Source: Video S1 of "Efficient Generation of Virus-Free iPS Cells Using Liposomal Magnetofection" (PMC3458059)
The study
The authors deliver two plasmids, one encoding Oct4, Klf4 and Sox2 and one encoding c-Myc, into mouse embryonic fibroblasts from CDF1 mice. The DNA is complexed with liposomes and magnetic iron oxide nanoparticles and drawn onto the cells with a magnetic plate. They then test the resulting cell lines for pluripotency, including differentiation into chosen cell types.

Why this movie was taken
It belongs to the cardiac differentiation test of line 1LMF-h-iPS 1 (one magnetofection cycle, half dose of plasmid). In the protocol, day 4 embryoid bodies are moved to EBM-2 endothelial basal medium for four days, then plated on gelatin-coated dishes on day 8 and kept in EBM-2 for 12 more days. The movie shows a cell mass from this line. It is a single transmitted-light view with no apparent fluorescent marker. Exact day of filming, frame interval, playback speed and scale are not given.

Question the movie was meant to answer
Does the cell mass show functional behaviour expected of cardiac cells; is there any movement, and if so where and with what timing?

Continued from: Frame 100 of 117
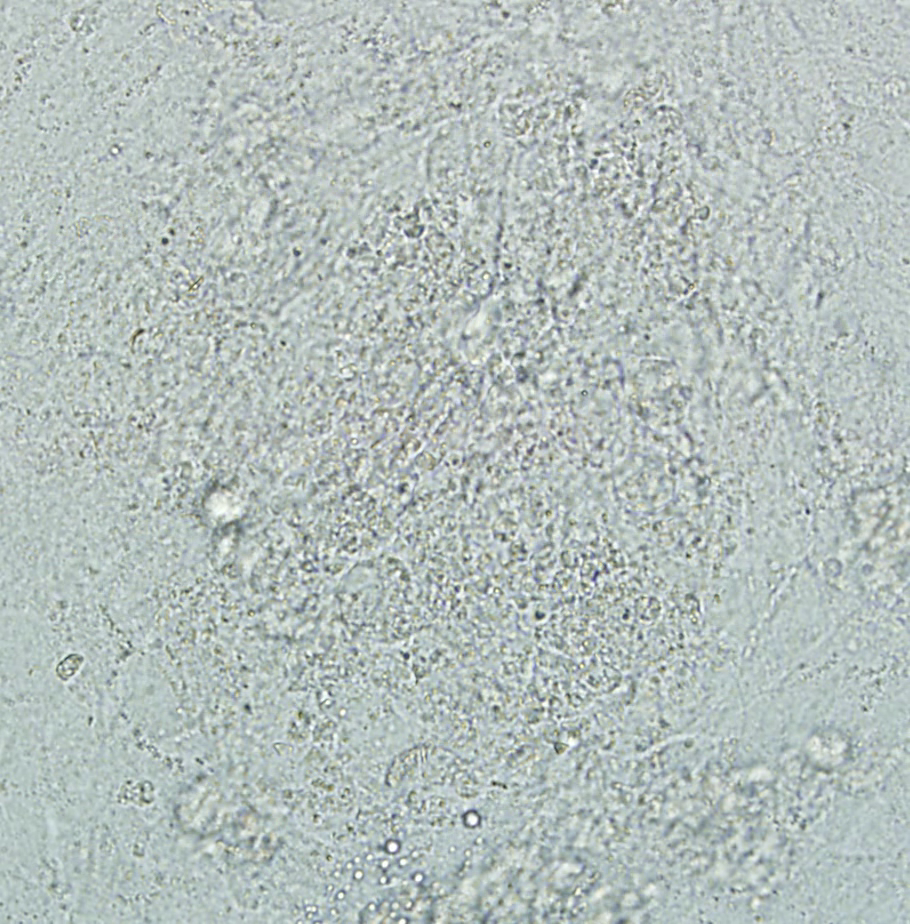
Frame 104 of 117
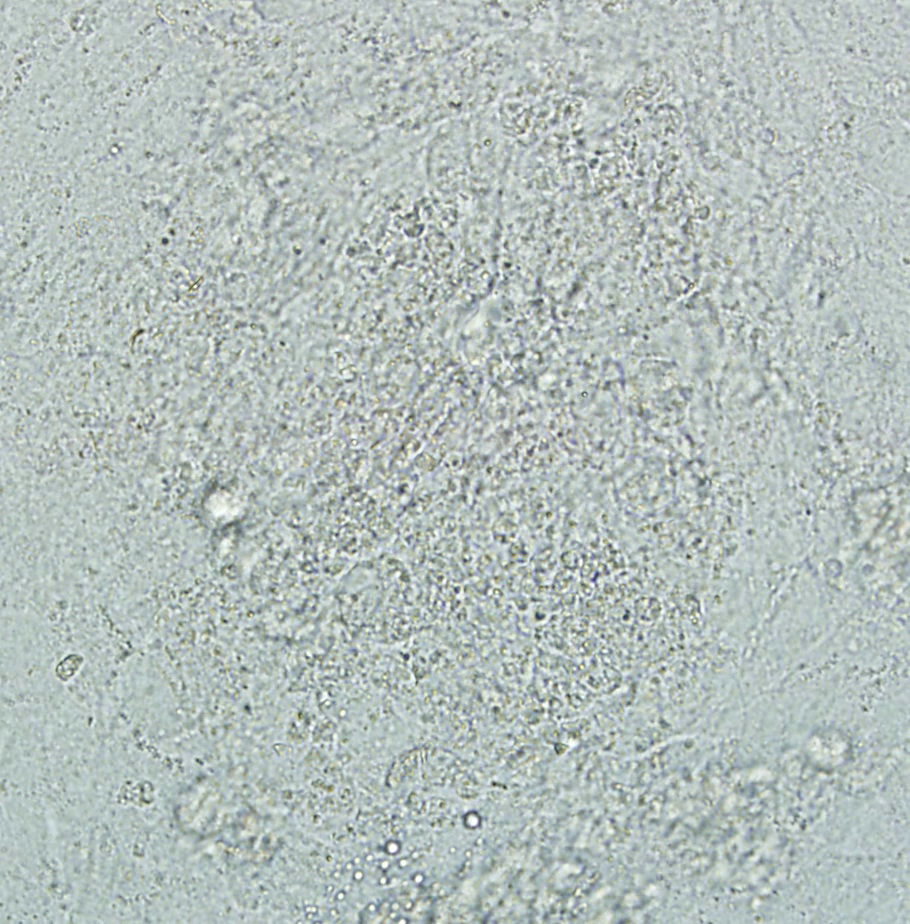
The contractile tissue keeps recoiling after its third shortening, and the remaining displacement halves to about a quarter of the peak by frame 104. The rim of the central cleft becomes smoother while the opening stays broad. The strand above it and the dark streak beside it lose contrast, and a short bright line sharpens in the granular cells at the upper right edge. The hooked strand drops farther back, and the vacuole-like body and lower round bodies continue outward, so real travel accompanies the change in focus.

The mound is probably flattening as more of the force-bearing cross-bridges detach and elastic matrix returns it toward its resting shape. The same stage came near frames 22 and 58, also about 15 frames after onset. The decline therefore repeats despite the longer rest before this pull, which supports a stereotyped, cardiomyocyte-like twitch with variable intervals. The slow last part of the recoil and any return to rest remain to be seen.

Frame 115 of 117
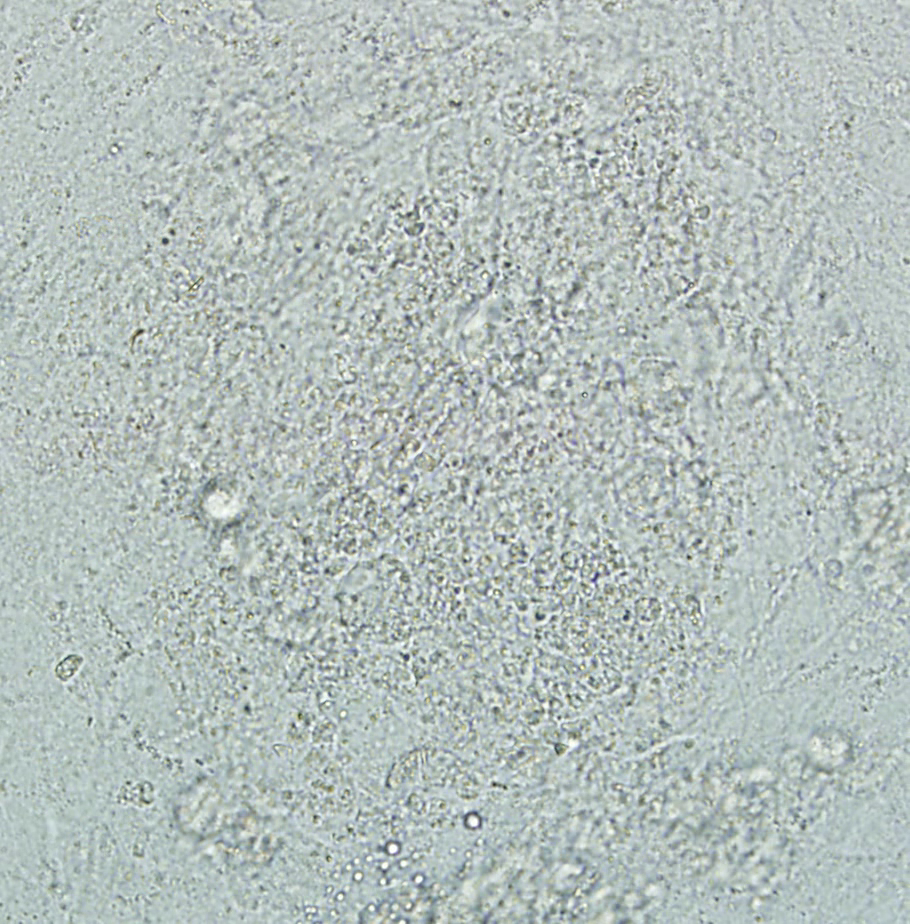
The contractile tissue runs through the slow tail of its third relaxation and comes nearly to rest, with no fourth shortening. The displacement left at frame 104, about a quarter of the peak, falls below a tenth by frame 115. The vacuole-like body at the margin eases outward and becomes rounder and more evenly rimmed, as it did late in the two earlier cycles. The central cleft stays open, and the strand above it and the granular cells of the core settle close to their resting places. Residual strain is probably dissipating while calcium stays low and elastic matrix sets the tissue's shape, although a small focal shift could add to the rounding.

Three shortenings at one site have now each been followed by recoil, which supports spontaneous, cardiomyocyte-like beating over crawling or sustained contraction. Intervals of about 37 and 46 frames would place the next onset between about frames 126 and 135, after the clip ends, so this stillness does not mean that beating has stopped. Absolute beat rate and cell identity remain unresolved without a time scale or marker.

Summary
The outgrowth probably contains an electrically coupled contractile patch within passive, mixed tissue. Over 117 frames the patch shortens and recoils three times. The pulls are first evident at frames 7, 43 and 88; matched stages of the cycles lie about 37 and then 46 frames apart. Each view is shown for three frames, so single events are timed only to about three frames, but the three cycles sample different stages, which rules out a looped clip. Each pull reaches its height within a few frames. Tissue crowds together most in the upper core around the central cleft and in a smaller granular spot toward the vacuole-like body, with projected area falling locally by around a tenth. The vacuole-like body and the lower mass are towed toward these sites as strongly as the core itself, and the outlying clumps follow by less. Clear recoil shows by frames 16, 52 and 97, and half of the travel is undone near frames 17, 54 and 99. The rest returns in a slow tail that lasts until about frame 34 and frame 73, and is nearly over by frame 115.

In cardiomyocytes, pacemaker depolarisation triggers calcium release and sarcomere shortening, gap junctions spread the excitation, and calcium removal allows elastic recoil. This would explain the sequence, but the movie shows only the mechanics.

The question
The movie answers partly. The mass clearly moves: an upper patch around the central cleft shortens and recoils repeatedly, towing the rest of the mass, while movement fades toward the far flat periphery. Frames 7 to 34, 43 to 73 and 88 to 115 show the three cycles, and frames 46 and 91 show the convergence best. Shortening takes about six frames or fewer, half-relaxation follows about ten frames after half-shortening, and full recovery takes roughly thirty. This is functional behaviour expected of cardiac cells. Three beats with unequal intervals cannot define a rhythm, and without a frame interval there is no beat rate. Without a marker, cardiac identity remains an inference; skeletal or smooth muscle is not excluded.

The companion movie of a second line from the same study also beats with uneven spacing, over nine beats about 34 to 73 frames apart. Its twitches are largely over within three to six frames. It too shows each view for three frames, so the slow tail here is probably a property of this tissue, unless the two movies play at different speeds.

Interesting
The patch varies its rest but not its twitch. Pacemaker firing or conduction into the patch may be unstable while calcium handling stays constant. Confidence is moderate, with only two intervals. Longer real-time recording with calcium or voltage imaging could separate late firing from blocked conduction. Isoprenaline should shorten the rests if the cells are cardiac; the equivalent drug raised the beating rate of mouse iPS-derived cardiomyocytes (PMC7169008).

The vacuole-like flank starts moving first, and the hooked strand across the cleft moves late and relaxes late, in all three beats (frames 43 and 88 for onset, 13, 52 and 97 for recoil). The delay is about three frames or less. Excitation may enter from the vacuole-like and upper side and sweep across the cleft; the alternative is that stiffer or slower-relaxing tissue delays the far side. Confidence is moderate for the order and low for the cause. Fast calcium or voltage imaging with displacement mapping would decide.

An oval body below the core carries fine parallel ridges in frames 1, 19, 52, 88 and 115. Its two ends travel together during each pull without drawing closer, so it is probably a passive passenger with folds or ridged debris and not a myofibril bundle. Confidence is moderate. Alpha-actinin and cardiac troponin T staining of the filmed area would test this, and the identity of the contractile patch.

